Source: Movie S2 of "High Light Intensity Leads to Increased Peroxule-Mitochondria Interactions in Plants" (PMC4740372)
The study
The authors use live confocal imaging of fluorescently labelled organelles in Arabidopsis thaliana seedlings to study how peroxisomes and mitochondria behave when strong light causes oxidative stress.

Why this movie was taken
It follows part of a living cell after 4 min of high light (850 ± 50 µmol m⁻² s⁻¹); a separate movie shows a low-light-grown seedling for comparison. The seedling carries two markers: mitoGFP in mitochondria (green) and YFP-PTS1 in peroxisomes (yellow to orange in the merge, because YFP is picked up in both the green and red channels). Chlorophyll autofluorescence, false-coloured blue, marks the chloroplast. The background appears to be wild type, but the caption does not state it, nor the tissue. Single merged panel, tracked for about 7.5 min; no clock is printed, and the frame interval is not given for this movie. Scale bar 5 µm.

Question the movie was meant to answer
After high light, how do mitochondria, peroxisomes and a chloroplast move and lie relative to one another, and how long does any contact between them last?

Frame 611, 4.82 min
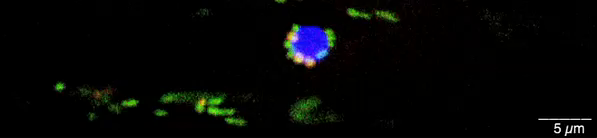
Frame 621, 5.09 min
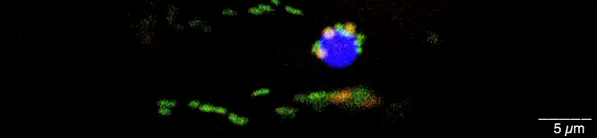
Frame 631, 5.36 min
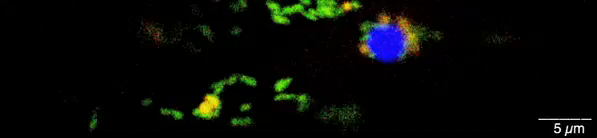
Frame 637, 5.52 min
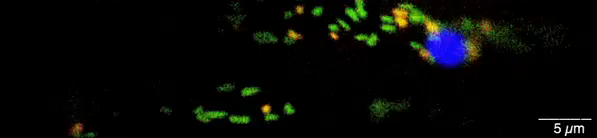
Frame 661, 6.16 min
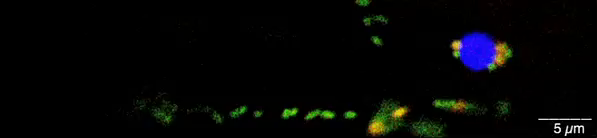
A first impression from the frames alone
The peroxisome group appears to make about one full turn around the chloroplast, always in the same sense, starting when the chloroplast begins to move fast. Seen: at 4.50 min three peroxisomes sit on the leading-lower flank. They lie on the trailing-lower flank at 4.71, the trailing side and top at 5.09, the top and leading side at 5.36, the leading side at 5.5-6.2, and the leading-lower flank again at 6.86-7.29 min. Each resolved shift, including the trailing peroxisome at 5.6-6.2 min and the mitochondria at 4.7 min, goes the same way round. The notes describe the pieces but not the net turn of roughly 360°. Inference: this sense fits a body moving forward while its upper side is dragged ahead, as by shear from the upper stream or rolling against the side facing the lower band. From 4.7 to 5.5 min the chloroplast travels about 14 µm (more than one circumference, about 11 µm) while the group turns roughly 200°, so rolling without slip does not fit. Earlier drift of about 10 µm gave little rotation. Unequal sliding of individual peroxisomes argues for mobile contacts or a rotating cytoplasmic sleeve. Rotation could continually change which organelles face the envelope.

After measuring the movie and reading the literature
Peroxisomes circle a chloroplast, but both ways round
On the one chloroplast filmed here after strong light, the attached peroxisomes travelled far around its rim in both directions, including while it crept slowly, so the idea of a single one-way turn set off by fast travel does not hold; whether they slide or the chloroplast turns is not settled.

The cause of the turning cannot be tested here: nothing marks the chloroplast envelope, the chlorophyll-texture test failed its control, and images are too far apart to measure the streams.

A chloroplast drifts along a cell after strong light with three peroxisomes on its rim. The first reader saw that group go once round, always one way, when the chloroplast speeded up, and proposed drag from a neighbouring stream.

Part of this holds, for one chloroplast. In frames 601-701 the peroxisomes move from the lower flank, up the trailing side, over the top and down the leading side, while the chloroplast covers 15 um in eight images. Two of three plausibly complete about 320-355 degrees. The third lingers on the trailing side until frame 661 and is gone at 667, while three are counted on the leading side soon after; four blobs are visible at 631. Matching is poor exactly during the fast steps, so a full turn of the same group is not shown.

The general claim fails over the whole file. Earlier, the trio drifts clockwise by about 180 degrees while the chloroplast creeps, swings about 280 degrees the other way in frames 317-367, then turns clockwise again. Neither a fixed sense nor onset at fast travel survives, which leaves little for shear or rolling. Early on, two peroxisomes jump some 80 degrees while the third stays, and later come back, so they are not locked together, provided their identities hold. The supplied clock is probably too slow: 7.5 min seems to span the whole file.

In sister Movie S6, one peroxisome goes about a full turn, anticlockwise. The oval chloroplast's fitted axis stays within about 17 degrees, and a mitochondrion opposite hardly moves during the first half turn. This excludes a turn in the image plane. It does not exclude a tilted disc spinning about its own short axis, which would look the same in outline. The mitochondrion also fades and is lost later, and a faint second red blob appears at frames 128-148.

The paper noticed turning: Figure 3I says the association persists 'despite the rotation of the chloroplast', and the text says the peroxisome 'swiveled'. It says nothing of it for Movie S2. Rotation and oscillation of large chloroplasts are also known. Circling is thus a further case of a known behaviour. What is left as new is the reversal, the turning in slow drift, and the relative movement of peroxisomes, which hints at sliding contacts; I put sliding at about one in three. A bleached envelope patch with fast volume imaging would decide it.

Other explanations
1. The whole chloroplast turns or spins with attached peroxisomes (the authors' reading of Movie S6), about 35%. For: group spacing is kept in much of f311-431; a spinning tilted disc fits the constant outline in Movie S6. Against: the f21-77 split, the lagging peroxisome in the window, the near-static mitochondrion in Movie S6. Not excluded.
2. Shear from the upper stream, or rolling, giving one sense when the chloroplast runs fast (first reader), about 7%. Against: about -279 deg with the same forward drift, and large turns when slow. In its favour: step displacement and rotation correlate weakly (r = 0.40, well-matched steps only).
3. Exchange, focus change and mislinking make the claimed 360 deg in f601-667; about 50% that it contributes (overlaps the others). Evidence: four blobs at f631, the trailing one lost at f667, correlations about 0.5. It cannot explain the better sampled turns at f307-431.
4. Splices or repeated frames: images are held for several frames, but the turns lie between distinct images in an otherwise continuous sequence. Unlikely.

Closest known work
PMC4740372 (source, opened): nearest. Same: an attached peroxisome goes round with 'rotation of the chloroplast' in Movie S6. Left as new: measured angles for Movie S2, reversal of sense, large turns in slow drift, and relative movement of the three peroxisomes.
PMC10726010 (opened, passages): large epidermal chloroplasts 'tend to oscillate and rotate', attributed to pulling by ER strands. Same in rotation that oscillates; no attached peroxisomes followed in the passages read.
PMC9632854 (opened, passages): peroxisome-chloroplast proximity increases in high light; cites laser and optical tweezer studies (Oikawa 2015, Gao 2016) that I did not open; no circling in the passages read.
PMC13680970 (opened, passages): by its abstract, indirect effects between moving organelles; no plastid rotation found.
PMC12086157, PMC4591342 (abstracts only): passive carriage of chloroplasts by flow; myosin-driven streaming.

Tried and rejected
Chlorophyll texture as a mark on the chloroplast: control failed (near-still images, zero-shift correlation 0.33, maximum 0.43; random pairs 0.55), so it says nothing. Chloroplast long axis in Movie S2: too round for most of the movie (1.01-1.2) and partly masked by residents. Long axis in Movie S6 as proof of no rotation: withdrawn, since a tilted disc spinning in its own plane keeps the same outline. Red-green shift agreement as proof of rigid rotation: not independent, YFP is in both channels. Rotation against displacement: r = 0.40, with the worst-matched fast steps excluded. Stream velocity: not attempted, organelles move several um between images. Cumulative automatic angle: not trusted across f617-651.

